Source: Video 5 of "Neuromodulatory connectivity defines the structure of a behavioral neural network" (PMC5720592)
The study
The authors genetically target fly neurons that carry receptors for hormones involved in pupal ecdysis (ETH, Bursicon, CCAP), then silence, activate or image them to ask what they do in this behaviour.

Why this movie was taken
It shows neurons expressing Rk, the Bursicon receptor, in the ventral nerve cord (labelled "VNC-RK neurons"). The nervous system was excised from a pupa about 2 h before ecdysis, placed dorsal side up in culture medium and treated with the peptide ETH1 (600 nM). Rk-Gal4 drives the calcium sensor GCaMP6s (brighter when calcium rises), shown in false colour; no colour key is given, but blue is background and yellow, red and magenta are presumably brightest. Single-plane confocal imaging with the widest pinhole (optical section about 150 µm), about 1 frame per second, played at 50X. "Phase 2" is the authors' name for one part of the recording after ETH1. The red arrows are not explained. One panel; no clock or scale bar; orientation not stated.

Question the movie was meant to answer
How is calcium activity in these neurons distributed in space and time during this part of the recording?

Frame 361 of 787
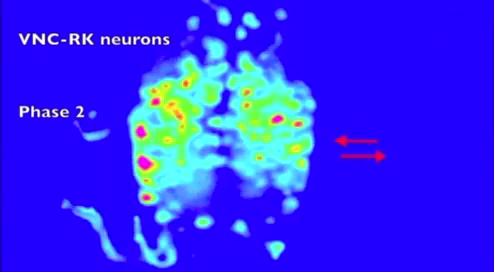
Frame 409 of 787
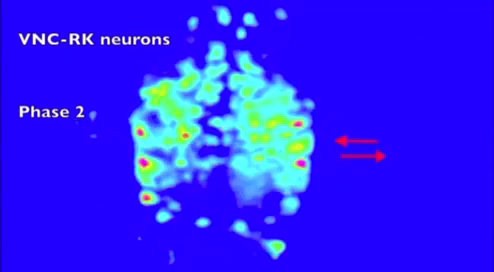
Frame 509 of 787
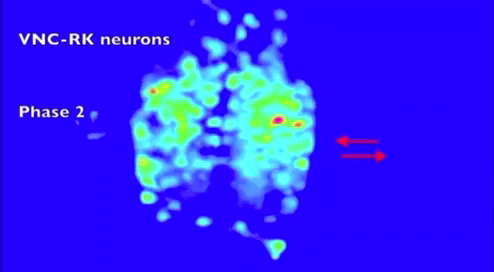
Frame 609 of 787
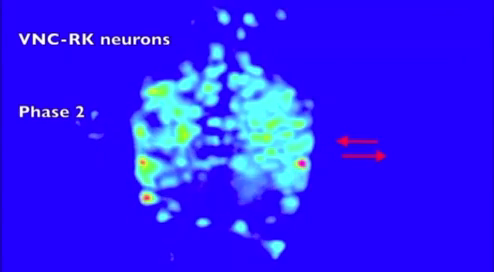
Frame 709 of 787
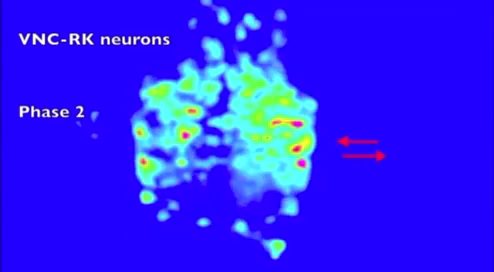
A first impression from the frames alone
Slips may fall on a half-cycle grid, as if a shared clock keeps ticking and only the choice of side fails. Seen: in regular alternation one side or the other bursts about every 20-28 movie frames. The first half's double bursts have a similar spacing (about 27, 24 and about 20 frames), which is roughly half its own period. The weak opposite-half events in the pauses (near 469, about 495, then 509-517; near 584, then about 607) are spaced similarly. Two independent half-cord oscillators would most simply be expected to repeat near their full period of about 46 frames. Inference: a common half-cycle trigger plus a left-right toggle that sometimes sends two events to the same side would explain the slips. A half-cord that can restart as soon as contralateral inhibition is missing would also fit. The opposite burst that builds between 409 and 427 fits the grid less well.

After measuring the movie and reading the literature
Same-side repeats come after about half a cycle
In one isolated fly nerve cord whose two halves normally take turns being active, the left half three times fired twice running, after about half a cycle rather than a full one, but the timing of these failures does not keep to the beat of a steady shared clock.

The tests that would settle the mechanism, cutting the midline or silencing one half, cannot be run here, and the one test of a steady clock that can be run came out against it during the slips.

In this fictive pupal ecdysis the two halves of the cord take turns. For about 350 frames the turn-taking is strict, 15 of 15 gaps, with a 46-frame period on each side and a burst on one side or the other about every 23.5 frames. Then it fails. The left half bursts twice running 3 times, 26, 22 and 20 frames apart (the third is weak), and in two long pauses the right half makes weak attempts.

So the first reader's main number holds: 3 of 3 full repeats come after about half a cycle, all below the shortest full period. Independent oscillators would rarely do that. The pauses are less tidy: full bursts are 76 and 90 frames apart, and the weak events that would fill the grid (gaps 32, 20, 30 and 34) include two doubtful ones.

A steady shared clock is not supported through the slips. Late bursts miss the earlier grid, and timing errors accumulate more than in any of 2000 simulated clocks. A drifting or reset trigger survives. Against my own first reading, the regular part does keep phase, better than shuffled gaps (p=0.006), so bursts are not simply timed from the last one throughout. Something stable is lost when slips begin. By eye, slips begin near the authors' border between Phase 2 and the transition.

My preferred account, inferred only, is mutual inhibition between halves: as drive falls the right sometimes loses and the left fires again after its usual wait. The first slip fits, since the right half twice starts just before the left and stays small.

I withdraw a claim from my first report. In Video 7 the lateral edges alternate at 15 of 15 beats, so that movie is not evidence for a beat with irregular choice of side.

The paper reports alternation and a mixed transition. Its Fig. 6C, from motor neurons in another preparation, appears to plot one left repeat at about half a cycle with a skipped right burst, without comment in the legend. Repetitive same-side activity is already described in the larval cord. What is left as new is the half-cycle interval and the loss of phase, in one preparation with three events. The raw traces of the authors' eight preparations could decide.

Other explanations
(1) Shared half-cycle trigger with a fallible left-right toggle. For: 3 of 3 full repeats near half a cycle; phase kept in the regular part; partner rises at the first slip. Against: late phase is lost (0 of 2000 simulated steady clocks); a partner bump above 1 appears at only 6 of 16 left bursts and 4 of 12 right bursts, so both halves are not visibly triggered at every tick. A drifting or resettable trigger is not excluded. About 25%. (2) Change of state at the Phase 2 to 3 transition, with near-half-cycle spacing a coincidence of three. For: alignment by eye with Fig. 5B (rms 2.7-3.5 s) puts frame 361 at about 30-32 min, near the border at about 32 min in Fig. 4A. Against: fit to Fig. 4A after 33 min is not convincing. About 20% as sole cause. (3) Independent oscillators of period 46: same-side gaps under 35 would occur in 0.3%. About 3%. (4) Artefact: no duplicates; zero partner bump at most bursts argues against fixed optical crosstalk; weak bursts at 469 and 587 match the burst pattern on both halves. About 2%.

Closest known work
Nearest opened: PMC12088524 (passages): isolated larval cord; left and right events 'may alternate, occur in isolation, or show repetitive ipsilateral activity', modelled with half-centre inhibition. Same: non-alternating repeats in an isolated fly cord. Differs: larva, head sweeps, no half-cycle interval in passages read. Left as new: the repeat interval being about half the running period in ETH-driven pupal activity (3 events), and phase kept before but lost during slips. PMC8716061 (passages): ETH-induced fictive ecdysis, sliding-window left-right correlation, stochastic alternating model with phase noise; slip timing not found. PMC8331185 (passages): pupal muscle imaging, alternating swings then irregular activity; no repeat interval found. PMC4637366 (passages): asymmetric fictive turning. Abstract only, not opened: PMC3542422, silencing one side of tadpole cord stops the other; PMC6477610, resetting and non-resetting deletions in a rat model; PMC8884723, escape and release circuits.

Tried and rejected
Fixed grid and free-period grid in the late part (no fit); independent oscillators; next burst locked to the end of the last (r=0.35); negative serial correlation in the regular part (-0.41, but -0.03 after removing left-right asymmetry); 'memoryless after each burst' for the whole movie (rejected for the regular part); irregular side choice in Video 7 (rejected); muscle movie as a test (movement); exact match to Fig. 4A after 33 min (not convincing).

